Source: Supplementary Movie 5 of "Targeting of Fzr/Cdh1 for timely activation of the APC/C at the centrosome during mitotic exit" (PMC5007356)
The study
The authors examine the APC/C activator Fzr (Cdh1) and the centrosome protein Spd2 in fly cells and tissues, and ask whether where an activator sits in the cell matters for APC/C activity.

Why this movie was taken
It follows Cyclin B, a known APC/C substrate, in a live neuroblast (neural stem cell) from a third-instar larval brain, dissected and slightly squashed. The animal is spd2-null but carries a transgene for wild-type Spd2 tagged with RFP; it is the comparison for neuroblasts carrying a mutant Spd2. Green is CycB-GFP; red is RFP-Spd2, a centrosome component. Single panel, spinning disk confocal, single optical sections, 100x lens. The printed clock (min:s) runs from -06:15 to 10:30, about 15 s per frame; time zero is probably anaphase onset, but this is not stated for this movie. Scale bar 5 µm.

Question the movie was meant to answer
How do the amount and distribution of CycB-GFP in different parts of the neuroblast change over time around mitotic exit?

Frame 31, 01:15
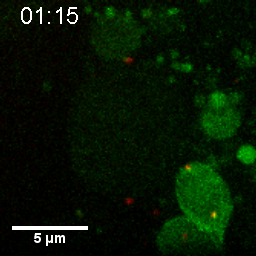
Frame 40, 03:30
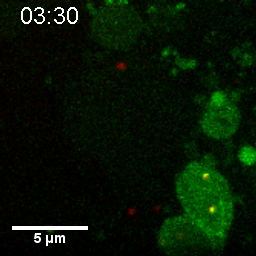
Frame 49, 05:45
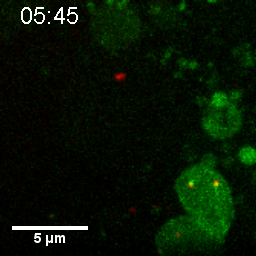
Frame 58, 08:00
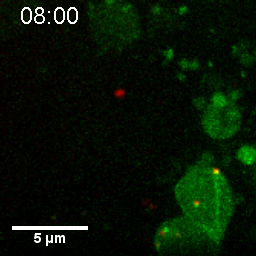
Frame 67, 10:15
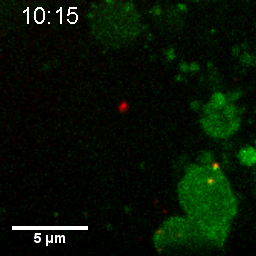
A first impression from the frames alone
The retained centrosome leaves the cortex and travels over 3 µm into the cell after division. Frames: the bright centrosome moves from close to the border with the overlying cell to well inside the neuroblast, at roughly 0.4-0.5 µm/min late in the movie, while that border and nearby cells barely shift from about 03:30. Established: in wild-type larval neuroblasts the active centrosome usually stays near the apical cortex through interphase, where it helps keep the division axis. Inference: cortical anchoring may be weak here, because of the squash, the tagged Spd2 rescue or a real early-interphase step, or the re-forming nucleus may carry the centrosome.

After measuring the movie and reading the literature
Retained centrosome dips inward after stem-cell division
After this fly neural stem cell divides, the centrosome it keeps moves over 3 µm in the image plane, from the cell edge towards the cell middle; one control cell in the same study makes a move of similar size and then returns its centrosome to the edge, but whether this cell would have done so was not filmed.

What could not be tested comes first. This is one cell filmed in single optical sections, without a membrane, nuclear or microtubule marker, and the movie ends while the centrosome is still moving inward. So its true 3D depth, any return, and the cause are unknown.

What is seen: the RFP-Spd2 spot kept by the large daughter moves 3.34 µm inward between 02:15 and 10:30, at 0.41 µm/min and almost straight. The overlying cell's edge stays put; nearby landmarks shift by 0.05-1.1 px, and one debris cluster by about 5 px, against 51 px travelled. Averaged Cyclin B haze suggests the cell still reaches that edge, and the centrosome's depth below it grows from 0.56 to 3.34 µm. The outline is very faint by then, and circle fits failed to show the trend. The red signal dips and recovers in a step, which could be a focus change, so z movement stays a live rival.

Five other movies were opened. A control neuroblast (s8), with neither the spd2 mutation nor RFP-Spd2, takes its centrosome to 2.7-3.0 µm deep by 4.5-5 min after anaphase onset and is back at 0.8 µm by 11 min. Three movies show rises of about 1 µm, modest beside the 0.46 µm scatter in s11. The fifth, s11, with the same Spd2-WT rescue, shows none. Return is clear in one of the five and weak in another. So a move of this size does not need the tagged rescue, but it is not universal, and only one other cell matches its amplitude. In s8 and s4 the inward centrosome bears an aster.

I favour an excursion during late mitotic exit (about 55%). Lasting detachment (about 25%) is the main rival: a later paper reports it when Spd2 is raised, though its WT rescue did not differ significantly from control, and another finds it in 4 of 68 control neuroblasts. Rotation or z movement takes about 15%.

The source paper's figure of this experiment, Supplementary Fig. 11, shows green-only stills to 04:00 and intensity curves. Fig. 6c shows a control centrosome inset at 07:00 and at the edge at 15:00, unremarked. The passages read never discuss position. What is left as new is a measured path and speed within minutes of anaphase, with one clear return in a control. Two older papers could not be opened. I score it as a real but small finding.

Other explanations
1. Lasting apical centrosome detachment, as in PMC10074082 and PMC6138640: about 25%. For: no return by 10:30; reported in 4 of 68 control neuroblasts and more often with raised Spd2. Against: the Spd2-WT rescue there was not significantly different from control (P=0.2479, n=45), with near-normal Spd2; those centrosomes are inactive and wander, while this path is directed. Activity here is untested. 
2. Cell rotation or z-movement projecting a still-cortical centrosome onto the middle: about 15%. For: single sections; the red signal dips and steps back up by 44% within 3 frames, as a focus change would. Against: a steady path over 33 frames with no loss of the spot. 
3. Drift, retraction from the neighbour or tracking error: about 3%. 
4. Squash or culture conditions, as a contributor to any of the above: untestable, all movies share the prep; s11 shows the prep alone need not cause it. 
5. Carried by the re-forming nucleus: untestable, no nuclear marker.

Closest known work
Nearest: PMC10074082 (passages opened). Same: the retained centrosome leaves the apical cortex; the Spd2-WT rescue was scored. Differs: scored in interphase, with loss of microtubule nucleation and wandering; not significant in the WT rescue. 
PMC6138640 (passages opened): occasional interphase detachment, 4 of 68 controls; no path or speed in the passages read. 
PMC7433902 (passages opened): wild-type daughter centriole described as anchored to the apical cortex throughout interphase, timed from telophase; no excursion mentioned in those passages. 
Left as new: a measured inward path and speed within minutes of anaphase, with return in 1 control cell. Not accessible: PMC3787375 (Lerit and Rusan 2013) and PMC2064831, an identifier recalled from memory for Rusan and Peifer 2007; an earlier description there cannot be excluded.

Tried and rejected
Stage drift. Cell pulling away from its neighbour. A cause specific to the Spd2 rescue as a requirement: rejected only on 1 control cell (s8). The idea that every neuroblast does this: rejected by s11. Brightening as proof of focus: dropped, because the signal only recovers to its earlier level and does so in a step. Measurements not used: circle fits (radius 2.7-7.2 µm, no depth trend); phase correlation of the overlying cell (jumps of up to 6 px); the basal centrosome track, unreliable late. Edge distances in other movies depend on a threshold set by local brightness; for s8 two settings gave 2.7 and 3.0 µm, and late s8 values rise to 1.5 µm and one frame lost the spot. Searches found no description of such an excursion.

